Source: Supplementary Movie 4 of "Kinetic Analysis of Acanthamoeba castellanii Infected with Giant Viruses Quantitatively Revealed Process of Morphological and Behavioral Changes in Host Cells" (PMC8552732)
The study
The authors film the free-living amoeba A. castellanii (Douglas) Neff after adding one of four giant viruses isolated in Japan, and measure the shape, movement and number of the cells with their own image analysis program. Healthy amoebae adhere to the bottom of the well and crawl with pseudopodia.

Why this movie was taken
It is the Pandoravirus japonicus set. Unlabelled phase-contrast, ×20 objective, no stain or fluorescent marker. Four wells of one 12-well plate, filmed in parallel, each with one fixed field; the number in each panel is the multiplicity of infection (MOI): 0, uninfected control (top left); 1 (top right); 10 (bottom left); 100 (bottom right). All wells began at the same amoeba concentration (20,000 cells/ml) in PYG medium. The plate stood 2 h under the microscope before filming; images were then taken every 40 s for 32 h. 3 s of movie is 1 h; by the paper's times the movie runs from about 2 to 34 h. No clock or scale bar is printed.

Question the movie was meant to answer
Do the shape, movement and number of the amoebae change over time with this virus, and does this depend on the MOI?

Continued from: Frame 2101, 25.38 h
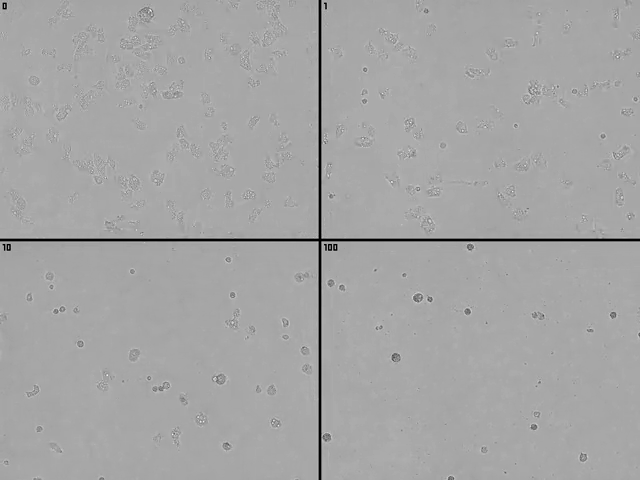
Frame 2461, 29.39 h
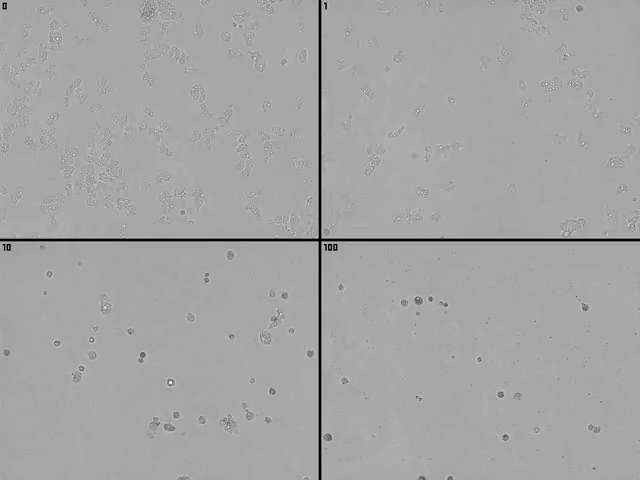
Virus dose now separates amoebae that have lost the crawling state from populations that keep it. At MOI 100, the large round cell beside its small neighbours stays anchored for four hours, while another large round cell slides smoothly to the field edge by about 27.4 h without pseudopods, so only passive movement remains. Fine specks there no longer climb steadily, staying near eighty to a hundred, and at about 29 h they start to appear at MOI 10 as well. Their late, dose-ordered arrival, and their scarcity in the control, fit release from infected cells better than inoculum that settled early. They could be virions or fine debris; no cell is seen to burst.

MOI 10 moves closer to the MOI 100 state: most of its thirty or so cells are compact and round. One, from the small cluster, turns bright-centred by 26.1 h and stays fixed, probably thicker or dying. A few granular cells still creep and take up or carry round ones they meet, as at 26.1 and 28.5 h.

At MOI 1, small round cells become fewer, not more, so my suggestion of spreading infection there loses support. Most cells stay spread, perhaps because effective infection is rare. Control trophozoites are more crowded, their clusters forming and dispersing; the dense body near the field edge ends broader, perhaps as an aggregate.

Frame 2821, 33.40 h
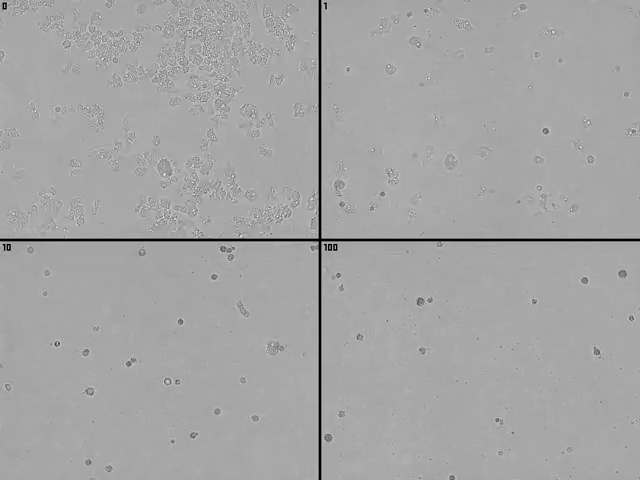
Virus dose now sets when amoebae leave the crawling state, and MOI 1 may be starting the shift. Spread cells still predominate there, but small, smooth, round cells increase after about 32 h to perhaps fifteen. This revives the low-dose rounding I discounted at 29 h. A second wave, in which virions from a few early infections reach their neighbours, is plausible, but release was not seen in that well and earlier round cells proved transient.

At MOI 10, roughly thirty cells fall to the low twenties, mostly round, while fine specks rise about fivefold over their earlier number by 31.5 h. Here, as at MOI 100, specks become common a few hours after rounding becomes general, so they probably come from infected cells. The round cells that could be followed drift away or are met by crawling cells and do not burst. The bright-centred cell stays fixed, but its centre dims, so its fate is uncertain. A granular clump still travels and one elongated cell appears, so traction survives in a minority.

At MOI 100, two large round cells stay anchored, while a smaller one holds until about 31.4 h, then slides away, again fitting gradual loss of grip. Numbers stay near eighteen, with no lysis resolved.

Control amoebae, now the most crowded, pack into and leave dense clusters within forty minutes, so crawling, as well as growth, sets local density.

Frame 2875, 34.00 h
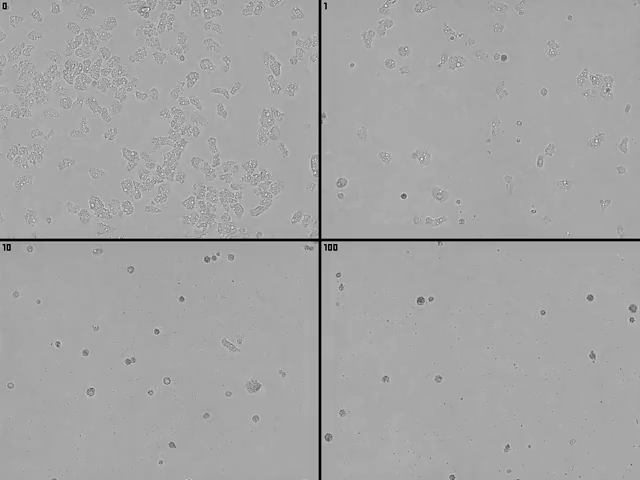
Control amoebae finish fully motile: the dense cluster loosens within about twenty minutes and the trophozoites crawl apart, so their crowding is a changing arrangement and not lasting attachment. The large dense body lengthens and travels several body lengths to the field edge. This favours a large, living cell over the aggregate I suggested, though several cells moving together cannot be excluded.

At MOI 100, most round amoebae slide one shared way. One large cell ends beside a small fixed neighbour, while the two anchored giants stay put. At MOI 10, loose round cells slide a different shared way, and three of a small cluster leave the fourth behind. Different directions in the two wells fit local flow better than plate movement. The granular clump and elongated cell there approach, then separate, so crawling survives in a few. Fine specks increase again at MOI 10 and stay common at MOI 100.

MOI 1 stays mostly spread; its round cells do not clearly increase, leaving a second wave unproven. The visible endpoint is thus dose-dependent rounding and arrest with little or no net growth at high dose, accompanied by specks that may be released virions; lysis is not resolved.

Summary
*Acanthamoeba* trophozoites grip the floor, push out actin-driven pseudopodia and contract their rear to crawl. In other work, Pandoravirus enters by phagocytosis, infected cells round up 8–10 h after infection, and virions leave by lysis or exocytosis (PMC9879987). Here, amoebae at all doses were still mostly spread at 2 h and crawling by 6 h. At MOI 100, rounding built from about 8 h, involved half the cells by 10 h and most by 12.8 h. Crawling largely stopped, and weakly attached cells then drifted, probably in gentle medium flow. Fine specks multiplied from about 13.5–14 h to roughly tenfold by 23 h. Two large cells kept changing shape with little travel until about 22–25 h, so contraction outlasted useful traction. At MOI 10, rounding was partial at 12.8–21 h and predominant by 25–27 h, and specks followed from about 29 h, though a few cells still crawled at 34 h. At MOI 1, most cells stayed spread and mobile, but numbers gained little after 13 h. Control cells kept crawling and multiplying into a crowded population. Infection itself and lysis were never directly resolved.

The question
Yes: shape, movement and number all changed with dose, but the movie answers only partly. Shape and movement are the clearest. At 12 h almost nine in ten measured MOI 100 cells are compactly rounded, against four in ten or fewer in the control; MOI 10 reaches about two-thirds from 27 h. The sequences around 13–15 h show crawling against arrest or drift. Number is weaker evidence: from 2 to 34 h, the control rises from nearly thirty to well over a hundred, while MOI 10 ends in the twenties and MOI 100 near eighteen, up from ten. MOI 1 ends near fifty. The floor area covered by cells rises about fourfold in the control, doubles by about 14 h at MOI 1 and then gains little, and ends near its start at MOI 10. Single fields, uneven starts, edge crossing and drift prevent separating blocked division from death or detachment.

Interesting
At MOI 100, effective traction fails before contractility, and grip is lost cell by cell (13–25 h). Infection may uncouple adhesion from actomyosin. I am fairly confident of the order in the two large cells, less so for the population. Live actin imaging, interference reflection and controlled flow would test it, with inactivated virus as a control.

At MOI 10, crawling amoebae carry round neighbours. One large round body travels with a granular cell at 16.3–16.8 h, drifts alone at about a quarter of its accompanied speed, and is picked up again from 19.8 h; smaller round cells are moved too, though one was left behind. Confidence is high for transport. Whether adhesion or partial engulfment does it, and whether it spreads virus, is a guess. Differently labelled cells and a viral reporter, followed by confocal imaging, would test both.

Fine specks multiply at MOI 100 from about 14 h and at MOI 10 from about 29 h, each time a few hours after rounding becomes general, but not in the control. The paper's MOI 100 wells with three other giant viruses show no comparable rise. This fits released micrometre-sized virions, or fine debris, better than inoculum settling early, and no tracked round cell was seen to burst. Confidence is moderate that infected cells are the source and low that the specks are virions. The roughly 15 h gap between the doses is about one infection cycle, so MOI 10 may show mainly a second round; that is a guess. Virion immunostaining, timed titration after washing away inoculum, and membrane-integrity dyes could test release and separate it from cell death.

